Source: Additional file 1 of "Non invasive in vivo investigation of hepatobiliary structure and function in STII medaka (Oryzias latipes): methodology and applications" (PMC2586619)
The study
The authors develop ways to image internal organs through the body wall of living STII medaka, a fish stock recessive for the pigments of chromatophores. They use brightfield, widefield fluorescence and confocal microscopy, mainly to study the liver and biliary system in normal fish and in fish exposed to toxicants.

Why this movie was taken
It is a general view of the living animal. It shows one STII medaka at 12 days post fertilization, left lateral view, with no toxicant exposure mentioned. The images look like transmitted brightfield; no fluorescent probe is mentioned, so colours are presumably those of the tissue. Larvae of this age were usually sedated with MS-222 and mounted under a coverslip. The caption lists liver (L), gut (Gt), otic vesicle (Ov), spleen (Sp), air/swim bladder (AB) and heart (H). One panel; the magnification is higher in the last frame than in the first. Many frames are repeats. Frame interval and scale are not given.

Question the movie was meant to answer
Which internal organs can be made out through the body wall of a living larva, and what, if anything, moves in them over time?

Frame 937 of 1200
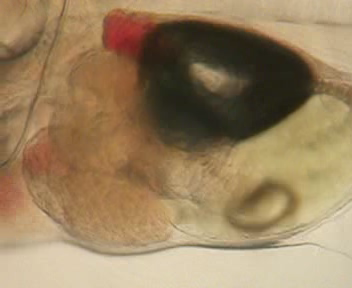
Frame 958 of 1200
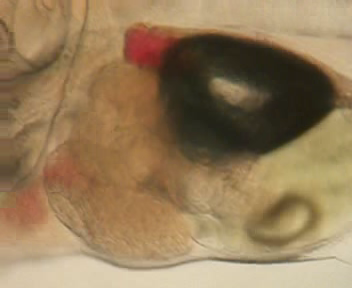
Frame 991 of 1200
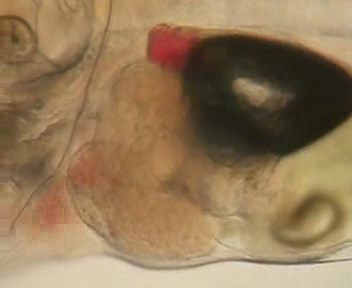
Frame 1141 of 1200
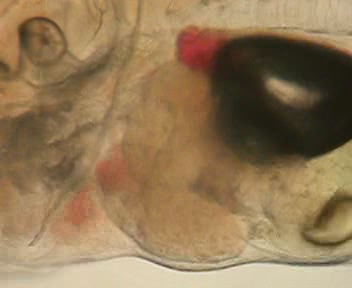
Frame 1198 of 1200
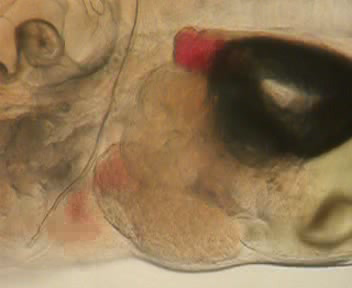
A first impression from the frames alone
The rear blood patch pulses opposite to the front one although it appears to lie within the liver's outline. Seen: the rear patch is reddest when the front one is a narrow column and palest when the front one is broad, repeatedly, while spleen and liver show no such rhythm. Known: in teleosts hepatic blood reaches the sinus venosus, then atrium and ventricle. Inference: an atrium or sinus venosus overlapping the liver in depth is most likely. A less likely and more interesting alternative is pulsatile blood in the hepatic vein outlet, driven back or held up by atrial contraction, so that cardiac pulsation would reach the liver's drainage.

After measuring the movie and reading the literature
Beating blood pool overlaps the fish's liver
In one living see-through fish larva, a pool of blood that looks as if it lies inside the liver fades just when the blood pool in front of it fills and then slowly reddens again, which fits a part of the heart's inflow overlapping the liver, while no pulse was detected in the liver tissue.

What cannot be settled comes first: this movie has no optical sections, wall marker or visible flow direction, its frame interval is unknown, and it shows one animal. Chamber identity and mechanism are therefore untested, and a focus-based attempt at depth was inconclusive.

Through the flank of this 12-day medaka larva, two red blood pools lie below the pharynx. The rear one appears to sit inside the front edge of the liver. The first reader saw it redden as the front pool narrows and asked whether the heartbeat reaches the liver's drainage.

The pulse is real in 2 of 5 stretches analysed. Rear redness oscillates with a period of about 8.5 frames, while spleen, liver, pharynx and background show no such rhythm. Removing compression keyframes leaves the opposition. A second stretch at lower magnification gives the same period and timing. The other three, small or short and moving, gave no clear rhythm. Front and rear are opposed in 4 of 4 windows of each good stretch.

The phase needs correcting. The rear pool is palest when the front is fullest. But the front is at its minimum 0.31 of a beat later, while the rear peaks only at 0.65. It pales fast and reddens slowly, as a chamber feeding the one in front would. A paler crescent below the front pool reddens as the front narrows. Some measures are weaker: the front core is strongest at twice the beat frequency, and whole-front redness lacks a significant fundamental.

The ordinary explanation is the inflow side of the heart overlapping the liver in the line of sight. The source paper labels sinus venosus and left duct of Cuvier at 11 days and shows the atrium against the liver's front edge at 20 days. A related paper says the heart occupies a concavity of the liver by two weeks after hatching. Rear, front and crescent may be sinus venosus, atrium and ventricle (my lean), or rear and front may be atrium and ventricle.

Backward flow into the liver is poorly supported. If the front is ventricle, the rear pales when the atrium should contract. If the front is atrium, storage of arriving blood is enough. No liver pulse was detected, although opaque tissue could hide a small one. A hepatic outlet continuous with the sinus venosus stays possible.

The other two movies opened do not show the heart. The paper shows the anatomy but, in the passages read, not this timing. Heart flow in medaka of this age is already measured. This is a clean but ordinary recording of a beating heart overlapping the liver.

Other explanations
1. Rear = atrium, front = ventricle (about 38%, part of the class above). For: the atrium abuts the liver front on the left in Fig 8A, and Fig 3B shows the heart against the liver; the front's minimum follows the rear's by 0.31 cycle, an ordinary atrioventricular order. Against: the crescent is harder to explain.
2. Hepatic-vein outlet inside the liver with backward flow driven by atrial contraction (about 3%). For: apparent position within the liver outline; about a third of the beat where rear reddens as front narrows. Against: if the front core is ventricle, the rear pales when the atrium should contract; if it is atrium, storage of arriving blood suffices, and the rear goes on reddening to 0.65 after the front minimum at 0.31; no liver rhythm (amplitude about 0.0002), though opaque liver could hide a small one. Flow direction is not seen, so it is not excluded.
3. Hepatic-vein outlet passively held up while the atrium contracts, continuous with the sinus venosus (about 6%). Not excluded; shades into the best explanation.
4. Compression, drift or illumination artefact (about 3%). For: block edges, second-harmonic power in the front core. Against: frequency differs from the 24-frame keyframe cycle, controls are flat, 2 stretches agree.

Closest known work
Nearest opened: PMC2410249 (passages read): see-through medaka; major yolk-sac veins converge at the sinus venosus, a left hepatic vein drains to the left duct of Cuvier, and by two weeks after hatching the heart occupies a concavity of the rostral liver surface. Same anatomy, though at an older age than this larva; no pulse timing in the passages read.
PMC11346936 (passages read): measured flow in medaka hearts 3-14 dpf, 145 bpm at 12 dpf, with retrograde flow at the atrioventricular canal and outflow tract; atrial inflow stated closed during ventricular filling. Same species and age; no sinus venosus or hepatic vein measurement in the passages read.
PMC9803310 (passages read): medaka heartbeat from pixel intensity in video; same kind of method, no liver overlap in the passages read.
PMC10485058 (passages read): adult zebrafish; blood flows back from ventricle to sinus venosus in nr2f1a mutants lacking atria, never in wild type. Adult and mutant.
PMC8946915 (not opened, search text only): retrograde A and V waves in human hepatic veins; a human counterpart of the reflux alternative.
Left as new: only the relative timing of three blood areas in one 12 dpf larva, with unidentified chambers.

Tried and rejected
Moment-based front width: weak (p 0.017). Whole-front redness: fundamental not significant (p 0.075), mainly second harmonic; could mean blood moving between core and crescent, but that is inference. Sharpness through focus changes as a depth test: inconclusive, chroma too coarse. Three of five stretches gave no clear rhythm. Frame rate could not be recovered. Searches on sinus venosus, hepatic vein or venous pulsation returned mostly clinical papers, so absence there is weak evidence. First draft said the crescent 'fills'; narrowed to 'reddens', since blood and muscle are not distinguished.

